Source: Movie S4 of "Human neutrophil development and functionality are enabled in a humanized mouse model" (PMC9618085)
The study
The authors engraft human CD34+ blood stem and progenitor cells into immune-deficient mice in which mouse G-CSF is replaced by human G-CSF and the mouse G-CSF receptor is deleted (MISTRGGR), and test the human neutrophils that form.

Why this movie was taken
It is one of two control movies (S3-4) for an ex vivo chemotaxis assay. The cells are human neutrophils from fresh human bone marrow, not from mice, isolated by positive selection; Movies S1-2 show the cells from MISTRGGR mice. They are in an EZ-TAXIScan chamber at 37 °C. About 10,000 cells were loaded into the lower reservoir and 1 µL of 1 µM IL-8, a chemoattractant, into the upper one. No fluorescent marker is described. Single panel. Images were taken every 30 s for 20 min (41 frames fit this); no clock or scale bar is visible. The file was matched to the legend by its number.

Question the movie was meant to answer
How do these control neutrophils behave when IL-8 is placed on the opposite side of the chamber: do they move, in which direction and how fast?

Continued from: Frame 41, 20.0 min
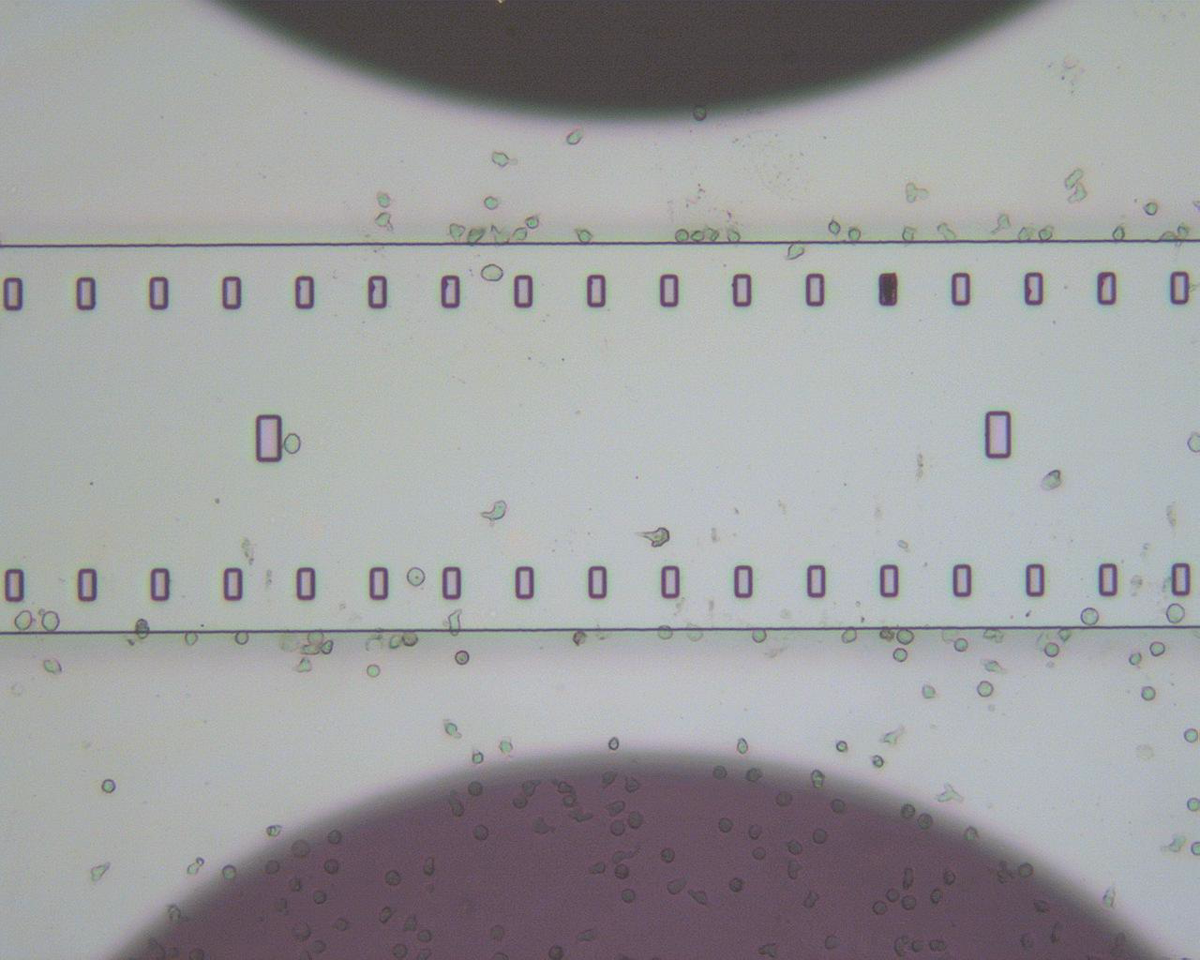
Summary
Human marrow neutrophils read the IL-8 gradient across the terrace and crawled up it one by one. Known neutrophil biology suggests CXCR1/2 and Gi signalling build an actin front facing IL-8 while myosin retracts the rear; this unlabelled movie shows only the shapes and paths that result. At 0 min most cells were round along the starting edge. By 0.5 min some had flattened into the gap, and by 2.5 min a second group was climbing, veering and realigning as it went. The first cell crossed by 6.0 min, about nine had by 9.5 min, about twenty by 12.0 min and roughly thirty lay beyond the IL-8 edge at 20.0 min. Most stayed near that edge. Recruitment slowed after about 9 min without ceasing: a late recruit still climbed at about 34 µm/min at the end. Meanwhile more neutrophils settled or crawled into view in the starting well, roughly doubling there. Many edge cells stayed round throughout, and one polarized cell crawled away from IL-8.

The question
The control neutrophils do move, predominantly toward IL-8. Eighteen cells tracked between the two post rows made 15 to 38 µm/min net, with a median near 29. The movie answers direction clearly: climbers at 3.5 min, the far-post crowd at 9.5 min, and migrants beyond a nearly empty terrace at 14.0 and 20.0 min. Stationary round cells beside moving ones argue against flow. The companion control movie ends with a similar crowd beyond the IL-8 edge. Speed depends on frame-derived times and a 260 µm terrace, the width reported for this device elsewhere (PMC3882058). The responding fraction is uncertain, since cells enter and leave view and overlap. Without an IL-8-free comparison, random spreading from one side is not formally excluded, though the sustained climbs make it unlikely as the main cause.

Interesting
1. One neutrophil lingered at a far post, was pulling away on a stretched tail by about 9 min, retreated freely from about 11 min and later crawled sideways (14.0 and 20.0 min). Its motor works while its path ignores or opposes the gradient. Elsewhere some human neutrophils migrate away from IL-8 or explore in many directions (PMC8653704, PMC5789854); receptor desensitization or contact with the post could also explain it. The path is clear; the cause is a guess from one cell. Actin and Gi-activity reporters, with a second IL-8 pulse, could test it.

2. Responsiveness varies more than motor capacity: late recruits matched early leaders, yet many edge cells never started. This could reflect maturity, as CXCR2 is thought to rise late in neutrophil development, or damage from isolation. I am fairly confident of the pattern, not the cause. Sorting by CXCR2, CD10 and viability before the assay would separate these.

3. Migrants gathered just beyond the IL-8 edge, and several rounded up. A shallow gradient, receptor saturation or loss of confinement could explain this. The accumulation is clear, the mechanism unknown. A fluorescent tracer, different IL-8 doses and a deeper gap would help discriminate.

